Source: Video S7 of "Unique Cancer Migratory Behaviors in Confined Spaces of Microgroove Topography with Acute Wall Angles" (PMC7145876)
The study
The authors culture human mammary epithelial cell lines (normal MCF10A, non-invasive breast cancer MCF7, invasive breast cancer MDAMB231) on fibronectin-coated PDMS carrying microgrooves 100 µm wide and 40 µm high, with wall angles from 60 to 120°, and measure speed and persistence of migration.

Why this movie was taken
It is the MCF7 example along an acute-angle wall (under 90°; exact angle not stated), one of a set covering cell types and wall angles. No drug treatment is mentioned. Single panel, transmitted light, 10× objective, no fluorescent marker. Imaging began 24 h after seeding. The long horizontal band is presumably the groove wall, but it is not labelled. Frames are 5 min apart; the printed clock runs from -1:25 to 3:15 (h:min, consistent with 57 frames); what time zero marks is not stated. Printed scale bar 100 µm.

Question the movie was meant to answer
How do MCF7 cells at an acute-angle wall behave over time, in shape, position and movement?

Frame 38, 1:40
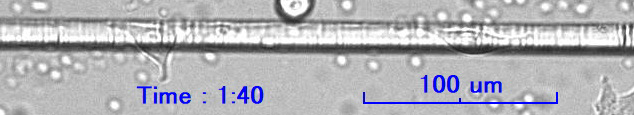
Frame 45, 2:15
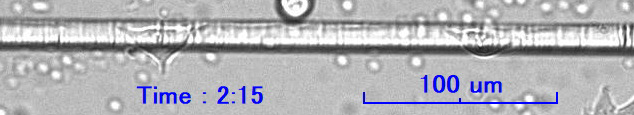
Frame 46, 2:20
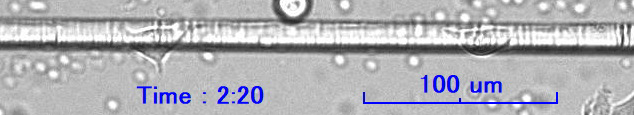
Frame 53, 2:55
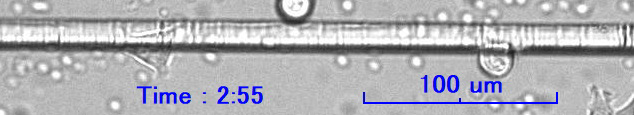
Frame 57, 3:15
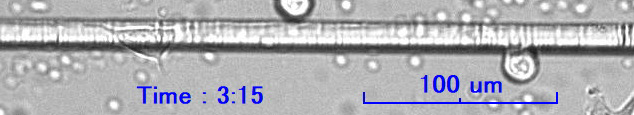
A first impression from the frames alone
Wall cell rounds after its longest process fails, respreads within about 20 min, then rounds again without dividing. Seen: the rightward process reaches about 55 µm by 2:30 and has left the far edge by 2:35. The body lurches toward the remaining stub at 2:40 and is a refractile ball by 2:45. It flattens with two tapered ends by 3:05 and is a ball of about 18 µm again by 3:15, with no division. Known: mitotic cells round and respread after cytokinesis, and weakly adherent cells round when contraction exceeds adhesion. Inference: a cell that spent hours stretched between edge adhesions may collapse once one long anchor releases. Repeated rounding suggests a cyclic imbalance between contraction and adhesion rather than one lethal event, but stress, early death or mitotic slippage remain possible.

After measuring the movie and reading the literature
Stretched cell loses its grip, rounds up twice
One breast cancer cell stretched under an overhanging wall lost its long arm, became a ball within about 10 minutes, briefly stretched along the lip of the wall and became a ball again, most likely ordinary rounding after losing its grip, although the cause was not tested.

The cause of this rounding is untested: the movie has no DNA, death, adhesion or myosin marker, and ends 30 min after the first ball. The one test it allows went mostly against a simple trigger. In this cell 1 of 3 losses of a long right process, and 1 of 2 departures from the corner, were followed by rounding.

The events themselves are real, in 1 of 2 MCF7 wall cells. The wall matches the paper's acute wall seen from above, so the thin far edge should be the corner beneath an overhang and the dark near edge its lip (inference). From 2:10 to 2:30 the cell pushes a thin process along the corner until it reaches about 53 µm beyond the body. At 2:35 the process is bowed and off the corner. At 2:40 the body has swung towards a hooked stub, and at 2:45 it is a bright ball, 20-23 µm wide with its rim. By 3:05 two tapered ends grip along the lip over about 40 µm; by 3:10 the cell is round again, about 10 µm further right. Frame shifts are small and no frame is duplicated. The stretch at 3:05 is not true respreading, as the body stays bright and thick. The left process was shortening and the body thickening before the right process came away.

Similar alternation appears in 2 of 5 other movies opened, one cell in each, neither MCF7 and both of doubtful label. In the movie listed as S5 one cell's body rounds four times in 110 min without visible division, twice with one process still attached, so complete release is not necessary there. The S6 cell alternates too. The other three were only sampled.

Rounding after loss of adhesion remains the best explanation, at about 65%. Mitosis (about 18%) and stress or early death (about 12%) are not excluded. At 5 min per frame, contraction and release cannot be ordered, and 'cyclic imbalance' rests on two rounds in one cell.

The nearest paper opened, PMC10165398, shows that partial adhesion loss rounds interphase HeLa cells over about 15 min through ROCK. What is left as new is one spontaneous example at a groove wall. The source paper cites this movie only for unchanged MCF7 motility; the figures showing MCF7 (Figs 2, S1, S2) give speed, persistence, motile fraction and fixed cells. Its tug-of-war account concerns MDAMB231. The group's earlier paper says cancer cells often detached from walls. This is a clear but ordinary case, n = 1.

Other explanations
Mitotic rounding, about 0.18: for, smooth ball of about 20 µm, thickening before process release, and only 30 min of follow-up. Against, it elongates with two grips at 20 min, rounds again and moves about 10 µm in 5 min, unusual for mitosis (established knowledge). No DNA marker, so not excluded. 
Mitotic slippage, about 0.02: no long arrest seen; untested. 
Stress or early death, about 0.12: for, sudden rounding and bright to the end. Against, process growth at 2:10-2:30, new grips at 3:05, no fragmentation or violent blebbing, neighbours not rounding. No death dye, and not followed past 3:15. 
Optical change on leaving the overhang, under 0.03 as the whole account: brightness is affected, but the outline changes too, and changes again in frames 54-57 with the body already in the open. 
Drift, splice or duplicate frames: not supported by a check.

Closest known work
Nearest: PMC10165398 (opened, passages). Same: interphase cells round over about 15 min after partial adhesion loss, with retraction fibres and ROCK/myosin, and can respread when replated. Differs: HeLa, forced by enzyme, no wall. What is left as new is one spontaneous example in one MCF7 cell at a groove wall, with a second rounding 25 min after the first. 
PMC5484713 (opened, passages): same group, 2017; cancer cells (MCF-7 among those tested) often changed direction or detached from walls; no rounding in the passages read. 
PMC7145876 (source, opened): MDAMB231 stretching and myosin tug-of-war at acute walls; no rounding described. 
PMC7614879 and PMC3763371 (not opened, search summaries only): mitotic rounding and respreading, the rival.

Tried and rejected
Process loss as a sufficient trigger: rejected, 1 of 3 losses followed by rounding. Loss of corner footing as a sufficient trigger: not supported, 1 of 2. Left wall cell: its left process shortened from about frame 17 on and the cell never rounded. Complete release as a necessary step: goes against 2 of 4 roundings in the movie listed as S5. Whole-cell segmentation leaked along the dark lip, so no area, aspect or circularity values are used; frame 57 width in a check contaminated by the label. Drift, splicing and duplicates: not supported. No systematic count of roundings was made over whole other movies. Searches (titles and abstracts only) found no report of repeated rounding of MCF7 at groove walls. The call allowance is used up, so nothing further could be run.

